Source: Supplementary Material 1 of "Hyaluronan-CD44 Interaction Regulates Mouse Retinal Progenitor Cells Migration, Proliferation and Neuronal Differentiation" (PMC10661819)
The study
The authors culture retinal progenitor cells from postnatal day 1 C57BL/6 mice and test whether hyaluronan (HA) and its surface receptor CD44 affect their adhesion, migration, proliferation and differentiation, and whether PKC, Nanog and microRNA-21 are involved.

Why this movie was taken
It is the time-lapse part of the migration tests. Phase-contrast, no fluorescent marker; cells kept at 37 °C, 5% CO2. Nine labelled panels in three columns, top to bottom. Left: Control; HA; HA + CD44 (presumably CD44-blocking antibody before HA). Middle: HA plus PKC antisense oligonucleotide (ASODN), Nanog ASODN, or miR-21 antagonist. Right: the matching controls, HA plus PKC sense oligonucleotide (SODN), Nanog SODN, or miR-21 negative control (NC). Images were captured every 30 s; total duration and scale are not given, and no clock or scale bar is seen in the supplied frames. Panel brightness and tint vary between panels and over time; a mouse pointer is visible in one supplied frame.

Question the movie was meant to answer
How do the cells move under each treatment, and does movement differ between panels?

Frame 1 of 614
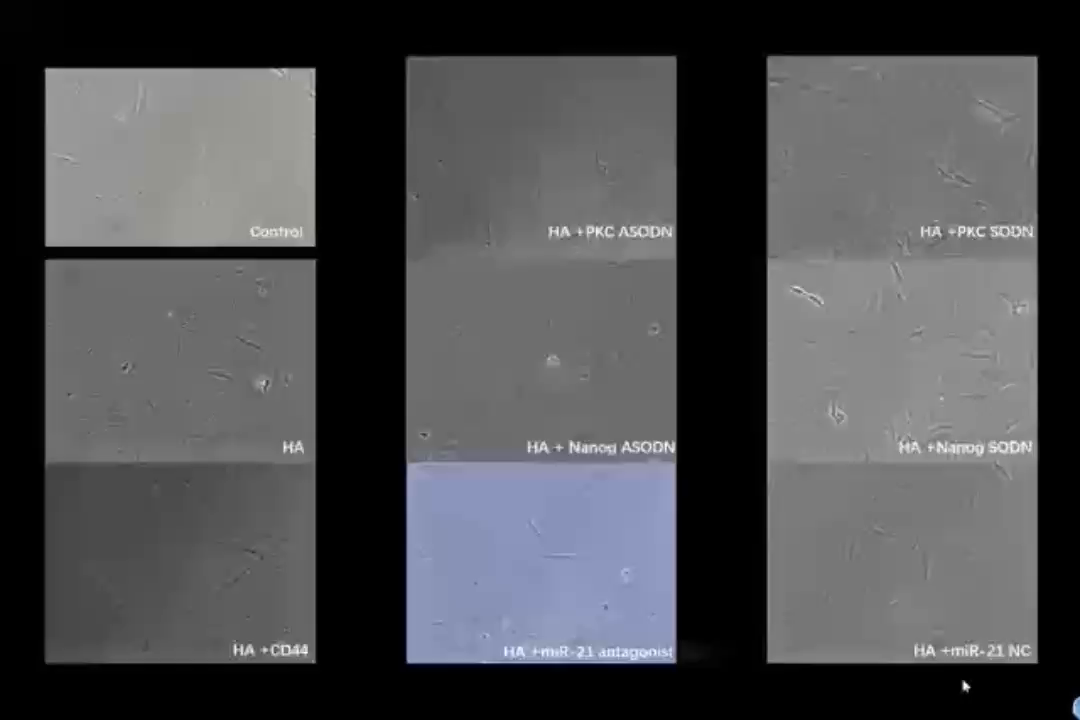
These are retinal progenitor cells from newborn mice, cultured as separate attached cells, so each must generate its own traction. Such a cell normally crawls by extending an actin-driven process, gripping the substrate, and contracting to pull its body and rear along. Hyaluronan can feed into this through CD44, whose cytoplasmic tail links to the actin cortex. In breast cancer cells, HA-CD44 binding activates PKC (the epsilon form), which leads to Nanog phosphorylation and raises miR-21 [PMC4848973]. The panels ask whether progenitors use a similar route to move, by probably blocking CD44, knocking down PKC or Nanog with antisense oligonucleotides, or inhibiting miR-21, each of the last three beside its own control.

Many cells are already attached and polarised: thin spindles with low phase contrast, as expected of flattened cells, are clearest with Nanog SODN and PKC SODN. One bright pair there, joined end to end under Nanog SODN, could be recent daughters or simply two touching cells. Compact, bright cells under HA, Nanog ASODN and miR-21 antagonist are thicker and less spread; they may be poorly attached, dividing or dying. Few spindles can be seen in the PKC and Nanog ASODN fields, but this first image is soft and thin cells could be hidden, so neither density nor treatment effect can be judged from it. One frame says nothing about speed.

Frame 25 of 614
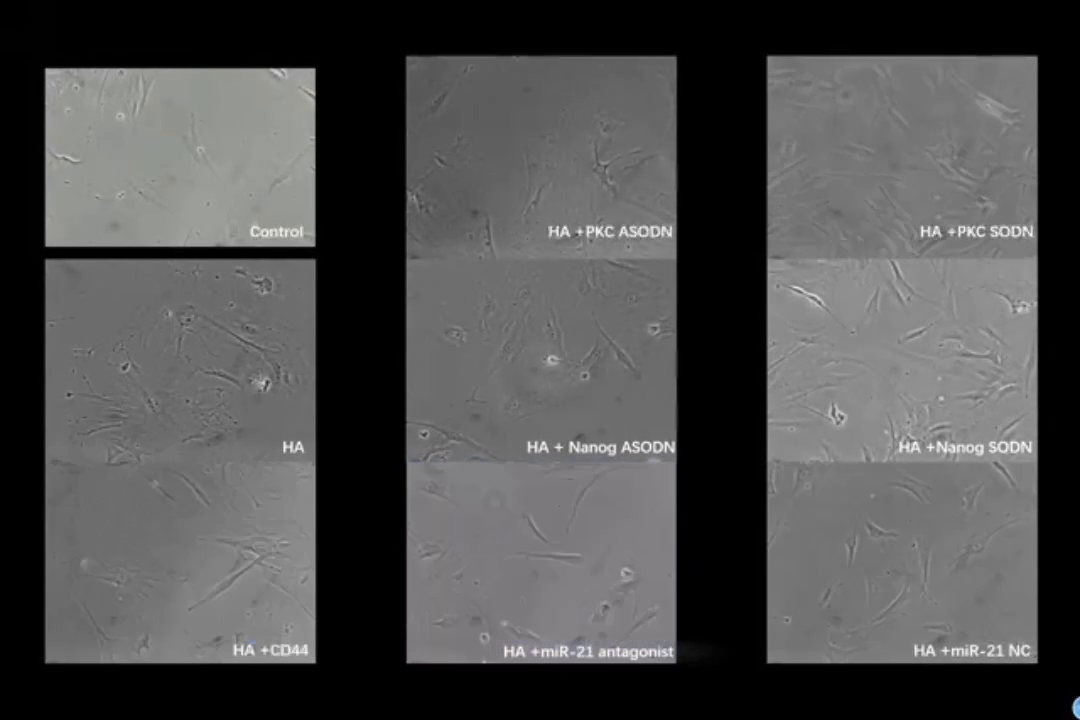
The progenitors are holding their positions and shapes: cells that can be followed, such as the paired spindles under miR-21 antagonist and the bright rounded cell under Nanog ASODN, neither advance nor retract. The extra spindles appear in place at full length as the image sharpens, so this is not new spreading or attachment. The PKC SODN cells change contrast abruptly at the end without changing their layout, as a shift of focus would do.

The clearer view shows that the PKC and Nanog ASODN fields do hold well-spread cells, including a branched one under PKC ASODN, and that several fields are crowded enough for cells to touch. Every treatment therefore leaves at least some cells attached and elongated, so any difference is more likely to lie in how adhesions turn over and the rear retracts than in an outright failure to polarise. The rounded cells have neither divided nor flattened, leaving their state open.

This stillness does not show that any treatment blocks migration, since all panels share it and the recording may not yet have been advancing.

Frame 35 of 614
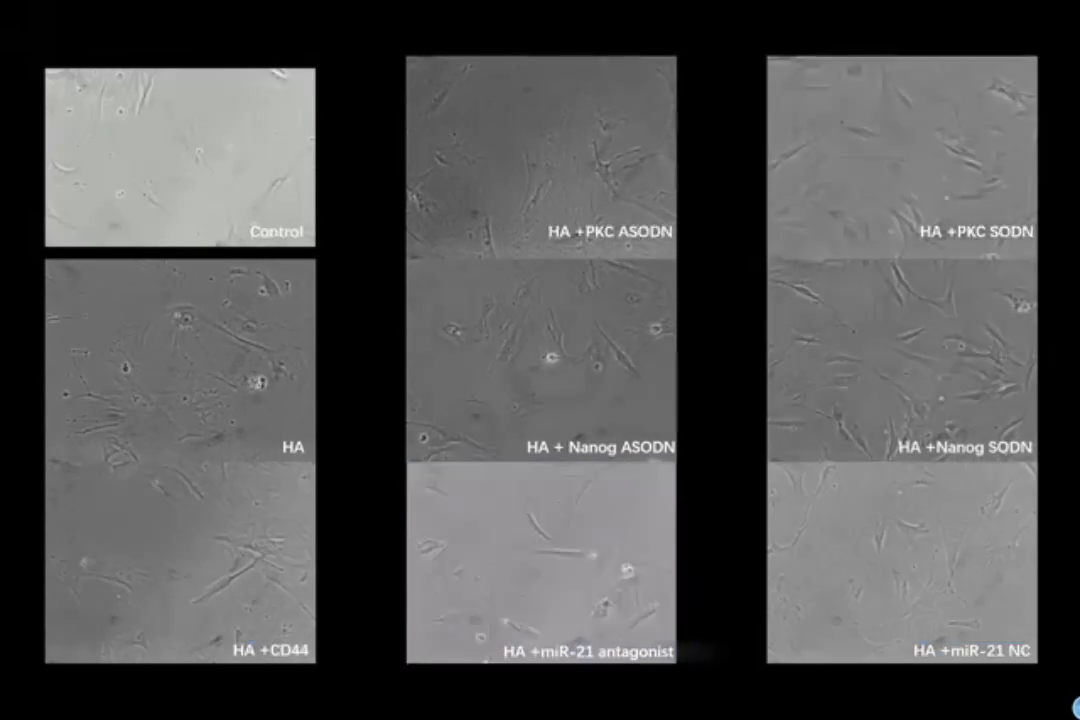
The progenitors have changed shape, most clearly under Nanog SODN. There, the compact bright cell near the lower left, which already had a thin tail, has been replaced in the same place by a flattened spindle, while nearby specks stay put. If this is the same cell, it has re-spread, so its roundness was not death; probably actin-driven protrusion and new adhesions restored its long axis. A neighbour near the top now joins the next cell by a curved process. With miR-21 antagonist, a bright rounded body now sits at one tip of the straight spindle of the pair, probably a loose cell or debris that has settled there.

Not all displacement is crawling: under miR-21 NC, cells and a small speck shift together, and the miR-21 antagonist cells also move as one block, so these fields themselves moved. Under PKC ASODN and HA + CD44, cells barely change, and the Nanog ASODN rounded cell stays round. That contrast fits the proposed pathway, but is weak evidence. Every panel changes in the same single step with nearly still frames on either side, so a stretch of recording has been skipped and the intermediate stages of spreading are not seen.

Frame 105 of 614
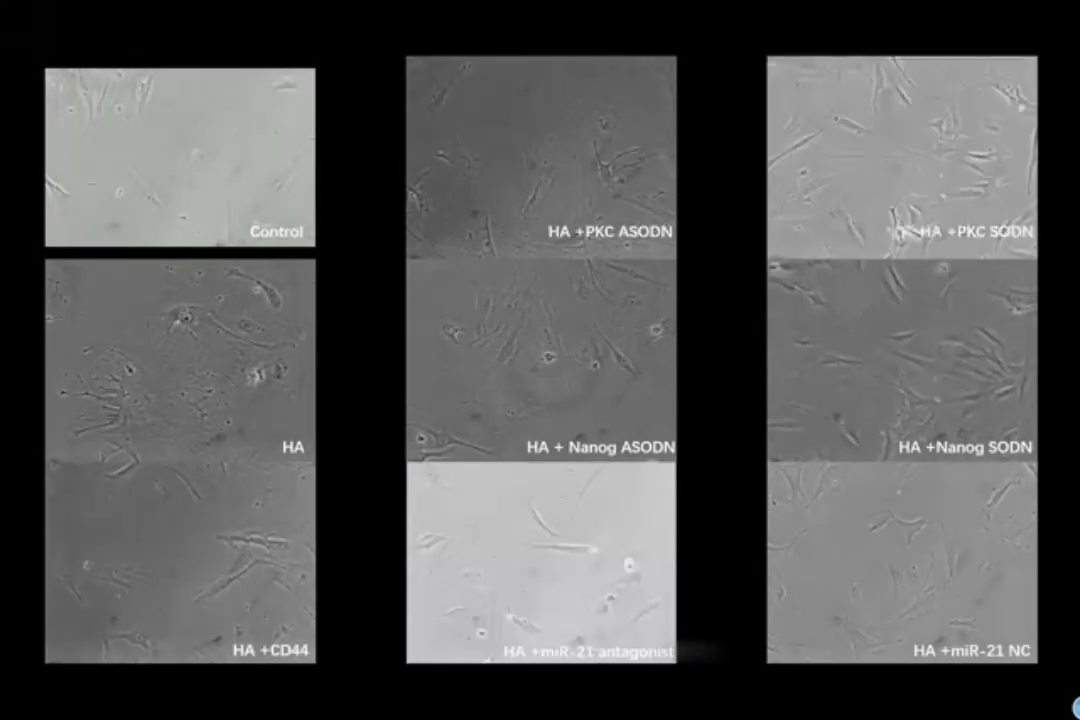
The progenitors in the HA, sense-oligonucleotide and miR-21 NC fields are remodelling, while those given PKC ASODN, Nanog ASODN or miR-21 antagonist largely hold their positions. With Nanog SODN, the curved bridge near the top thins and breaks, leaving both partners spread, probably because the thin process loses its grip under tension. A bright round cell appears at the upper-left corner and then turns irregular, as a cell regaining adhesion would. The cells converging on the right edge were already aligned and stay so, probably guided by contact with their neighbours. With PKC SODN, a bright, crowded body gathers at the lower edge. HA cells also change shape: one near the top right lengthens into a broad flattened body, and the group at lower left puts out clearer branches, suggesting renewed protrusion and adhesion.

Control cells shift too, so some motility does not need added HA. With HA + CD44, the long diagonal spindle stays put while the cells above it draw together into a brighter row. The Nanog ASODN rounded cell keeps its place but loses its smooth halo and becomes small and angular, so it is not inert.

This pairing supports a need for PKC, Nanog and miR-21, perhaps in adhesion turnover. However, unequal sampling between panels could also explain it.

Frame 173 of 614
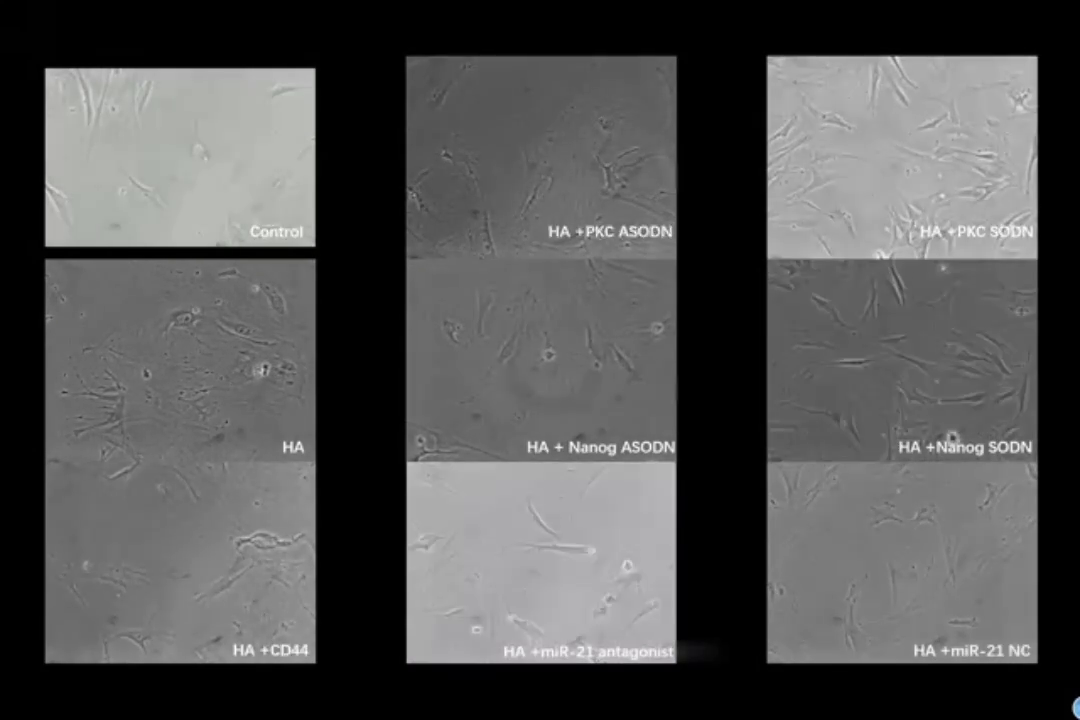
The progenitors with intact signalling keep rebuilding their shape and contacts. With miR-21 NC, the curved, joined pair near the top sprouts short processes and then parts into two separate, branched cells, as expected if actin-driven protrusions now probe several directions while the old long axis is lost. With HA, a compact, dark-centred cell trailing a thin process moves by about 6% of the field width away from the branched group, while specks beside it stay nearly fixed, so this cell truly crawls. With Nanog SODN, the group converging on the right edge keeps its alignment. A bright round cell appears late at the lower edge; it may be rounding for mitosis, loosening its grip or drifting in, as no division is seen.

With HA + CD44, the row of touching cells draws into a compact, jagged chain while the diagonal cell stays, so local contraction continues without clear travel. The miR-21 antagonist pair barely moves. The other inhibited fields are less static than they looked: under Nanog ASODN, the cell just right of the rounded one lengthens into a spindle, and under PKC ASODN the branched cell thickens its body on one spot. Inhibition therefore appears to slow remodelling rather than abolish it, although unequal elapsed time remains possible.

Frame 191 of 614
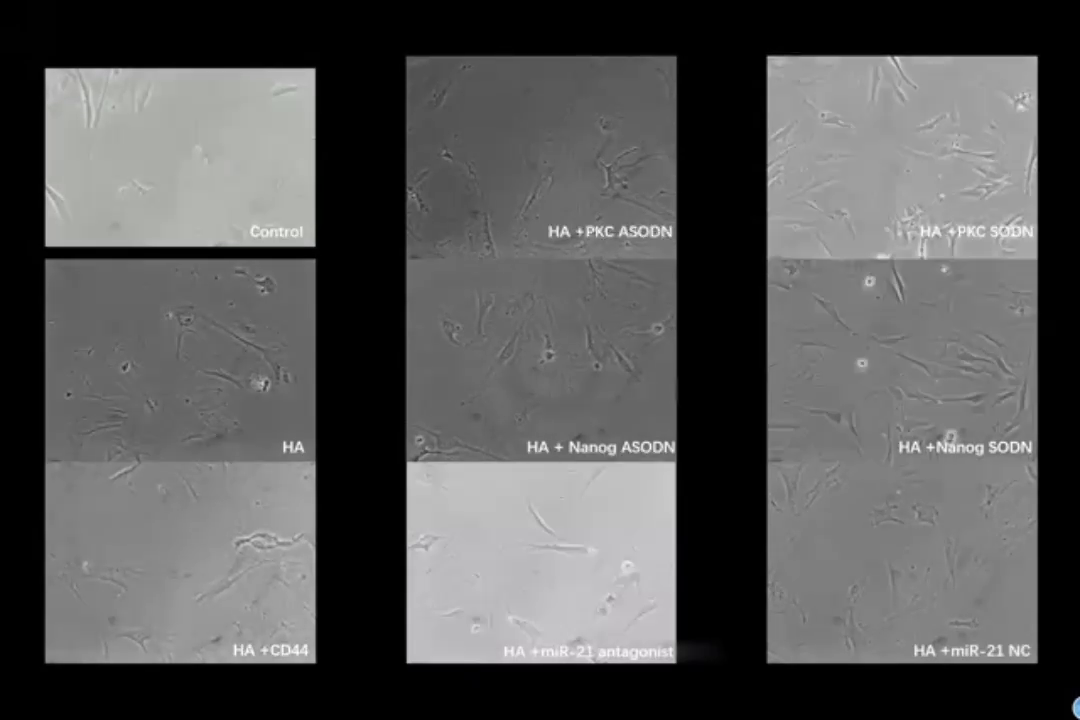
Two progenitors with Nanog SODN have given up their spindle shape and rounded up, most likely to enter mitosis. The one left of centre shortens and brightens first, drawing in both ends. The one near the top, until now touching the tip of the upper-left cell, thickens into a bright rod, then collapses toward its upper end into a smooth sphere. In other dividing cells, such rounding comes from adhesion disassembly, a contracting actomyosin cortex and osmotic swelling [PMC7423972], and crawling stops meanwhile. Smooth outlines argue against blebbing death, but no division is seen yet, so detachment remains possible.

The HA cells did not retract together: in one step the broad flattened cell near the top right becomes compact, the branched group at lower left becomes separate thin spindles, and the crawling cell is back where it began. This is the opening arrangement, so that record has very probably restarted. One control cell draws in its spindle and becomes branched. PKC ASODN, Nanog ASODN and miR-21 antagonist cells still change little. Two rounding cells in one field cannot establish a proliferation difference, but they show that not all shape change in these fields serves migration.

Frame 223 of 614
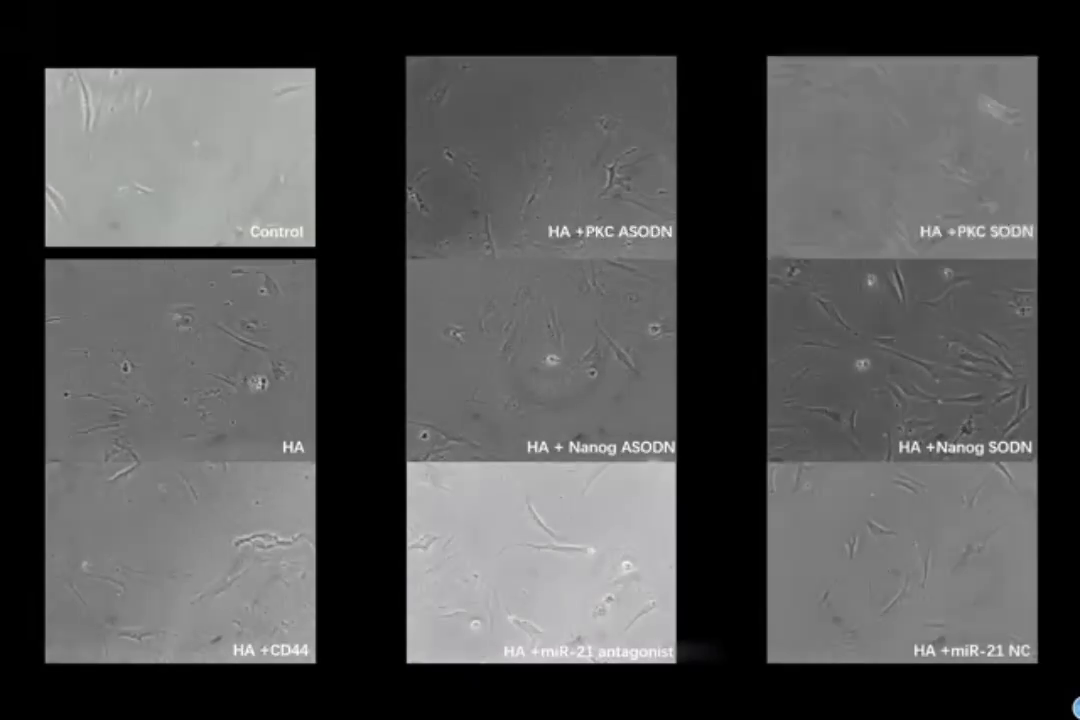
The rounded progenitors with Nanog SODN now behave as mitotic cells should. The one left of centre stays put as a smooth sphere, then becomes two-lobed, as expected if a contractile actomyosin ring is pinching it into daughters. The upper one becomes irregular and lobed slightly later. This strengthens the mitotic reading over detachment, although neither pair has visibly separated and re-spread. The bright cell at the lower edge instead flattens into a dark, irregular body, so it was still viable and has regained adhesion.

With PKC SODN, a spindle near the upper left shortens into a bright rod and then a compact body that still trails a thin process, probably also entering mitosis. That field then turns soft all at once, with a bright group at the upper right as at the opening, so this record has probably restarted and the cell's fate is lost.

The miR-21 NC and Nanog ASODN cells are also replaced in one step by their opening arrangements, so the spindles now seen with miR-21 NC are not branched cells that regained polarity. PKC ASODN is still advancing: its branched cell withdraws an upper process and shrinks to a thick body. The miR-21 antagonist pair holds its place.

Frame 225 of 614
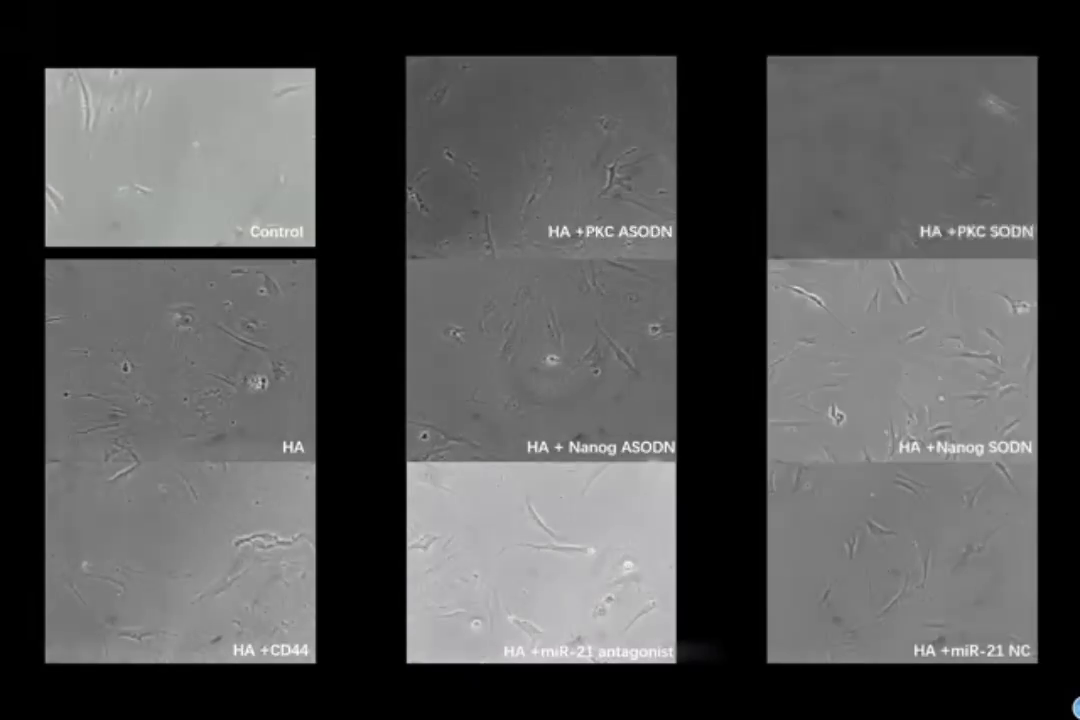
The progenitors did not make the change seen with Nanog SODN. Within one frame, nearly every cell there is replaced, both dividing-looking spheres vanish and the background brightens. Crawling, re-spreading and cytokinesis act cell by cell over minutes to hours, so they could not rearrange a whole field at once. The new arrangement, with a bright elongated cell or joined pair at upper left and a compact bright cell at lower left, matches the opening of this panel cell for cell, so the clip has restarted.

The two lobed cells are therefore lost before daughters separate, leaving mitosis likely but unconfirmed; the spindles now present should not be counted as their progeny. Later movement in this panel will not be independent evidence of motility if the replay continues.

PKC SODN cells fade further as the image darkens, without evident detachment. Cells in the other fields hold their shapes over this very short interval, which says nothing new about treatment.

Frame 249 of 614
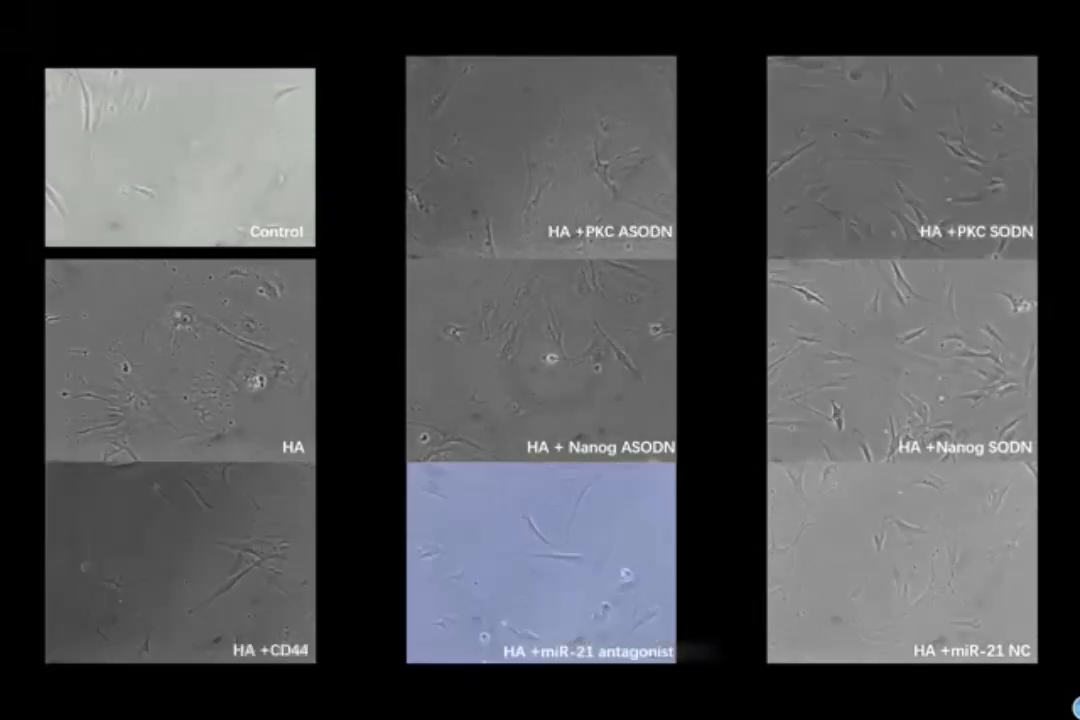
The progenitors under Nanog SODN are re-spreading again: the compact bright cell at lower left darkens and lengthens in place over several steps, and the cells near the right edge lie as they did at the opening. The clip is replaying. The stepwise change strengthens the reading that one living cell regains adhesion, but it is not a second event.

Several apparent changes elsewhere are not cell behaviour. Under PKC ASODN, the thick branched body becomes a thin branched cell in one step, as at the opening. The HA + CD44 cells hold still, then the jagged chain gives way at once to spindles fanned around the diagonal cell. The miR-21 antagonist field jumps in the same frame: the pair reappears almost in place, but the bright body at the spindle tip is gone and neighbours revert. All three records have very probably restarted. The sudden return of many spindles with PKC SODN is recovered contrast, not attachment.

With miR-21 NC, cells and specks shift together across the field in one step, so this is field displacement. Because every record repeats on its own cycle, treatments must be compared within one pass of each, and the apparent difference now needs more caution.

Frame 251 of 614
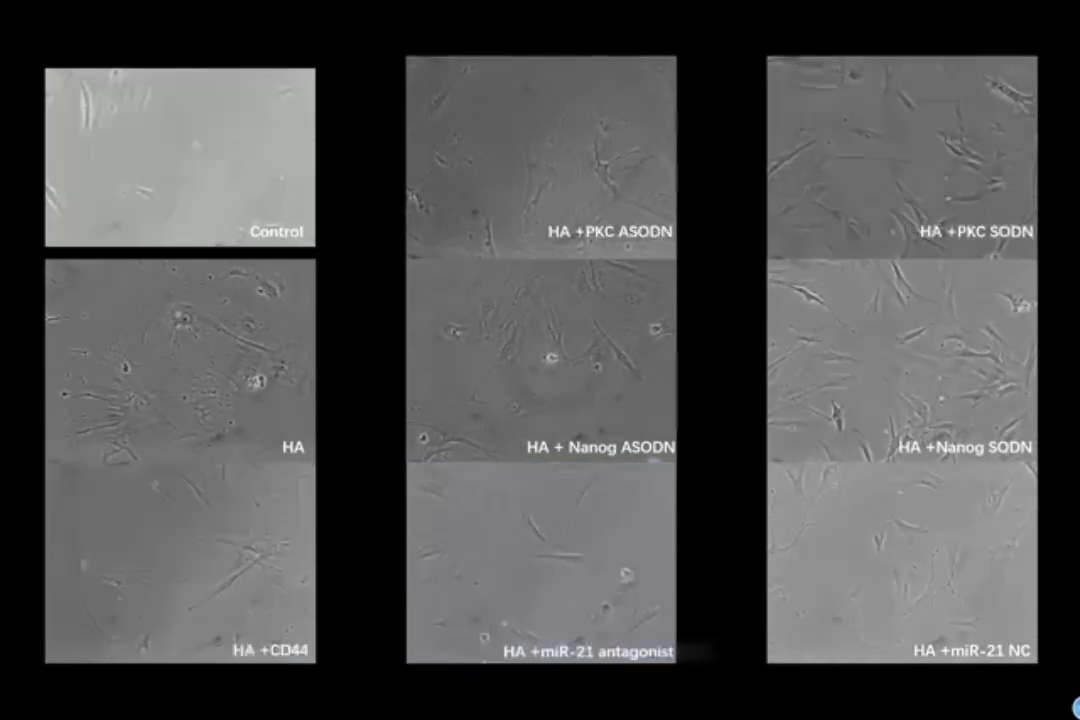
The progenitors show no convincing biological change over these two frames. With miR-21 antagonist, the pair of spindles, the rounded cells and their small neighbours all keep the same relative positions while the whole field changes tint. The curved spindle near the top seems shorter, but the other thin cells lose contrast too, so its ends have probably faded from view rather than retracted. True retraction would need adhesions to release and actomyosin to pull the tail in, one cell at a time.

Control cells fade in the same way, including the faint parallel spindles near the top. The HA + CD44 cells keep the fan around the diagonal cell, with softer outlines. The Nanog ASODN rounded cell and its spindle neighbours are also unchanged.

This stillness says nothing about treatment: the interval is very short, and Nanog SODN and PKC SODN cells also mostly hold their shapes.

